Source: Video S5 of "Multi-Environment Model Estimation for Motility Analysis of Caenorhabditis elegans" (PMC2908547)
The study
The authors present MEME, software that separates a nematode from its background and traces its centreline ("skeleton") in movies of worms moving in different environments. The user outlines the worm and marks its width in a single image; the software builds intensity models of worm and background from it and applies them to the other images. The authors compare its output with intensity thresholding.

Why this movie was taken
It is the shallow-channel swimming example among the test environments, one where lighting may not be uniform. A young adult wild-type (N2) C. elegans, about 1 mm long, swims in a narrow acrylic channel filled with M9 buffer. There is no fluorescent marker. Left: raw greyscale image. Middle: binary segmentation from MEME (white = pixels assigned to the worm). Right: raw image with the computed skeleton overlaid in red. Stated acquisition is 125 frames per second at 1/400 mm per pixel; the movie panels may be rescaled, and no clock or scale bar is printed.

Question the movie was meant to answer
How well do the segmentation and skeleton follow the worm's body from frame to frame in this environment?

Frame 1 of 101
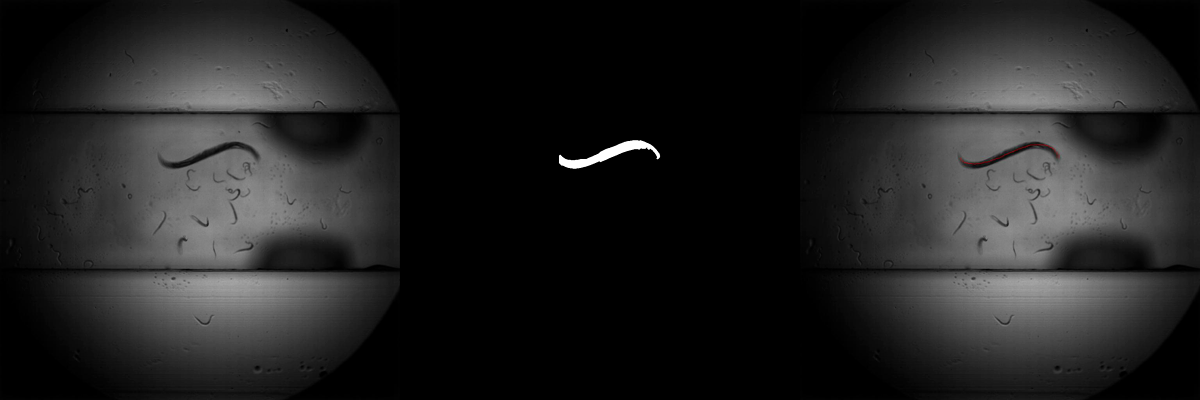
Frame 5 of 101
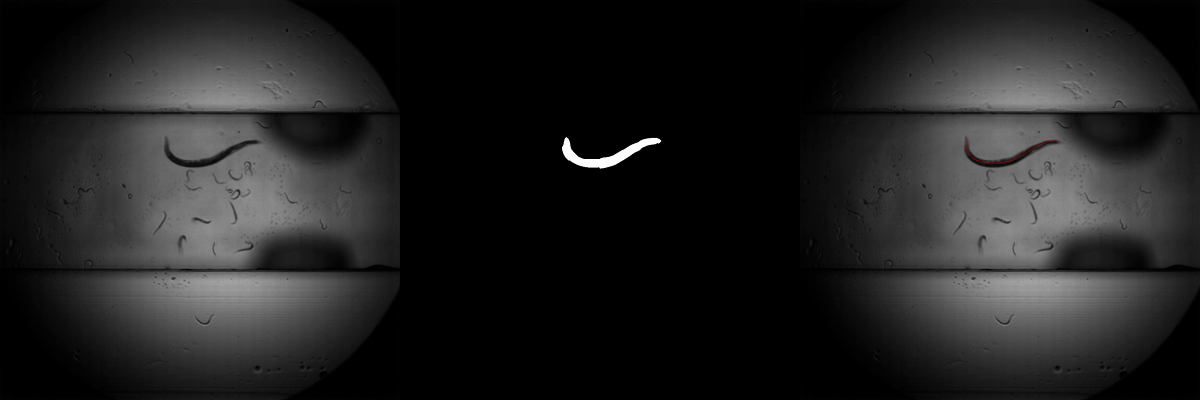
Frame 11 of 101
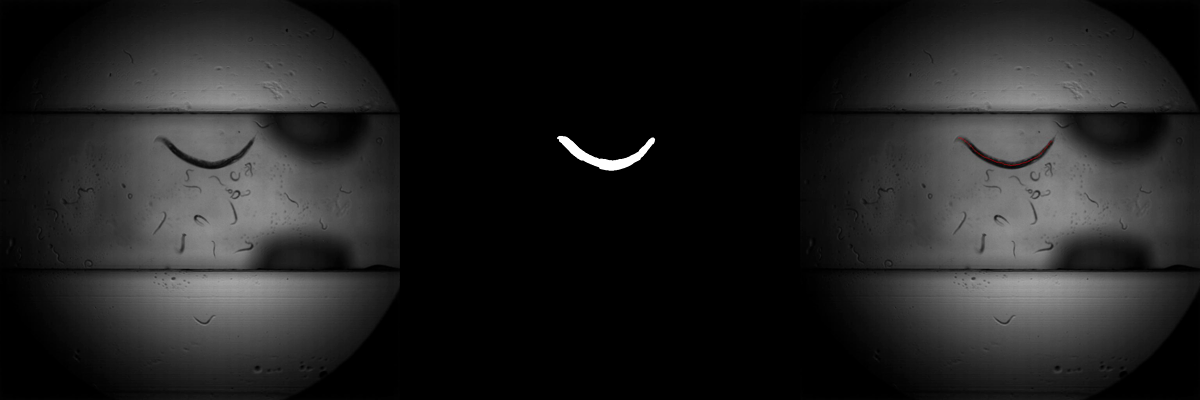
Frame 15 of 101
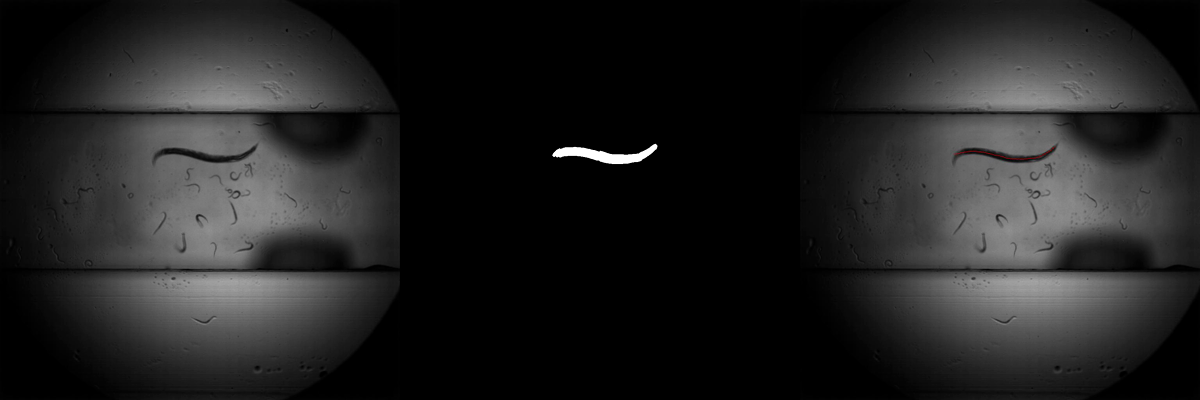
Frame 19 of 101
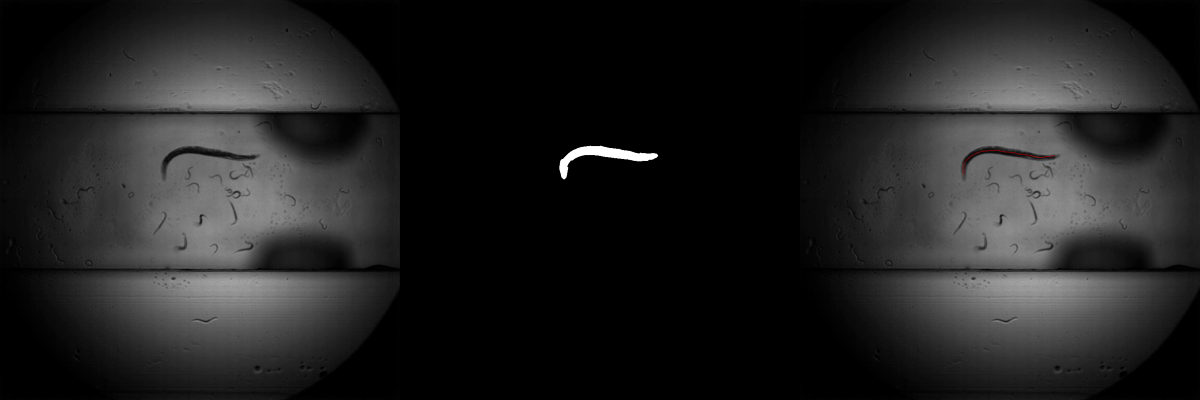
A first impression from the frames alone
The mask's main defects lie on a fixed lattice, including the tail hook that the notes blamed on a larva. Read roughly from the close-ups, the lower midbody step stays near the mask panel's vertical midline (frames 3-15, 34-38, 63). The blunt head in frame 1 ends at about two-fifths of the panel width. The thin tail in frame 1, rear notches in frames 6-19 and the start of the false hook in frames 30-32 all lie near three-fifths. The upper-edge step sits near two-fifths of the panel height (frames 26-29, 52-63, 80-81). These lines fit a grid of about one-tenth of the panel width. By frames 58-61 the tail tip has moved just short of the three-fifths line, so a boundary also explains why the hook does not return. This weakens the notes' larva-contact explanation. The inference is that worm and background models are fitted per tile, so apparent width and tip shape change where tissue crosses a tile edge.

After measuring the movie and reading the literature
Worm outline steps follow the software's background grid
Many of the small steps in the computer-drawn worm outline, and the start of a false tail hook, sit on fixed lines one-tenth of the image apart, most likely because the software models the background separately in square cells; they are processing marks and not features of the worm.

The test that would settle this, rerunning MEME with its grid shifted, could not be run, and my approximate re-implementation did not prefer the true grid once worm pixels were kept out of the background. What follows rests on the published masks.

A swimming worm bends smoothly, so any bump on its outline should travel with the body. Here many do not. Of 836 steps in the mask outline, 363 (43%) lie within two pixels of lines spaced one-tenth of the panel apart, where 23% would be expected. Of 400 possible grid positions, this one fits best; for a simple threshold mask of the same frames it ranks 365th. At matched brightness, all three testable vertical lines, x about 159, 199 and 239, beat every one of 72 off-grid columns. The midbody step is at column 198 or 199 in 25 of 57 frames, while the part of the worm lying there shifts from about one-third to nearly two-thirds along its extent. The horizontal line y=159 is supported by the step count but not by the matched-brightness test; y=199 is not established.

The first reader's wording goes too far in one way: 473 of 836 steps are off the lines, and the largest loss of dark pixels, 1,100 of 7,997, fills the cells at the head end and is not confined to their edges.

The tail hook in frames 30-32 is a loss of 12 to 15 dark pixels just right of x=239. The same loss occurs with no larva near in frames 1-3, 32 and 33. Rates do not separate the two explanations: 2 of 8 frames with a larva near and 5 of 25 without show the loss. A border is also not sufficient, since most frames with the tail in that cell show no hook. I favour the cell model because the loss happens without larvae, but less strongly than the seams themselves.

The paper supplies the likely cause: non-overlapping background cells with separate models, drawn in Fig. 4c. The worm model is global, contrary to the first reader's inference. The authors present the grid as a strength and report no seams; Figs 1, 6, 7 and Table S1 do not show them.

The pattern repeats clearly in one of four other movies, the gelatin one. Why one flank of the tail is rejected at equal brightness remains unexplained. The nearest other paper opened reports border differences from tiled neural networks. This is an ordinary processing artefact, with no new biology.

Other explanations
1. Larva contact makes the hook. For: larva pixels lie near the tail in frames 30 and 31, two of the three hook frames. Frequency does not exclude it: with at least 20 dark pixels in the cell, 2 of 8 frames with larva near and 5 of 25 without lose 5 or more, nearly equal rates on small counts. Contact frames 22-28 and 50-58 are weak evidence because few dark tail pixels (0-10) are then in the cell. Against: frames 1, 2, 3, 32 and 33 show the loss with 0 larva pixels near, and the loss lies on tail tissue right of 239. The larva does get attached to the mask tip in some of frames 23-28, a separate small fault. Likelihood as main cause of the hook: 12%.

2. Anatomy, focus or uneven light. The control mask from the same pixels lacks the lattice. About 3%.

3. Compression or scaling. Not tested separately; the spacing of one-tenth of the panel in both S5 (40 px) and S6 (32.5 px vertically) argues against fixed codec blocks. About 2%.

4. Why one flank is rejected: bubble in the cell, worm pixels left in the background sample, or fitting chance. In a version trained on frame 1, removing the bubble did not rescue the pixels (frame 30: 38 missed versus 45) and removing worm pixels did (0). Against leftover worm pixels: that version matches the masks less well (IoU 0.66 versus 0.74-0.80), and versions trained on frame 67 lose hook pixels even with the worm excluded. Unresolved.

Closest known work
PMC2908547 (source, opened): nearest of all; describes the cell grid, does not report its seams.

PMC7020775 (opened, passages): splitting images into tiles for U-Net segmentation gives small but relevant differences, mostly at object borders. Same: processing by tile changes outlines. Differs: neural network inference; no per-cell background model, no worms.

PMC10914126, PMC10804314 and PMC2729753 appeared only in search listings and were not opened.

What is left as new: only the measured positions of the seams in this movie and in S6.

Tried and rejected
Tile classifier: MEME's best offset was 0,0, but the control mask gained from tiles too, so not relied on. First all-shift ranking: shift 0 ranked only 5 of 40 in x and 4 of 40 in y, swamped by poorly sampled ends; replaced by checks. y lines in the matched-intensity test: not significant. Larva contact versus loss: nearly equal rates, 2 of 8 and 5 of 25. Bubble contamination: not supported. Grid shift in re-implementation: uninformative. Training frame: not identifiable. A hand-drawn reference outline was not made; my reference is a relative threshold mask.

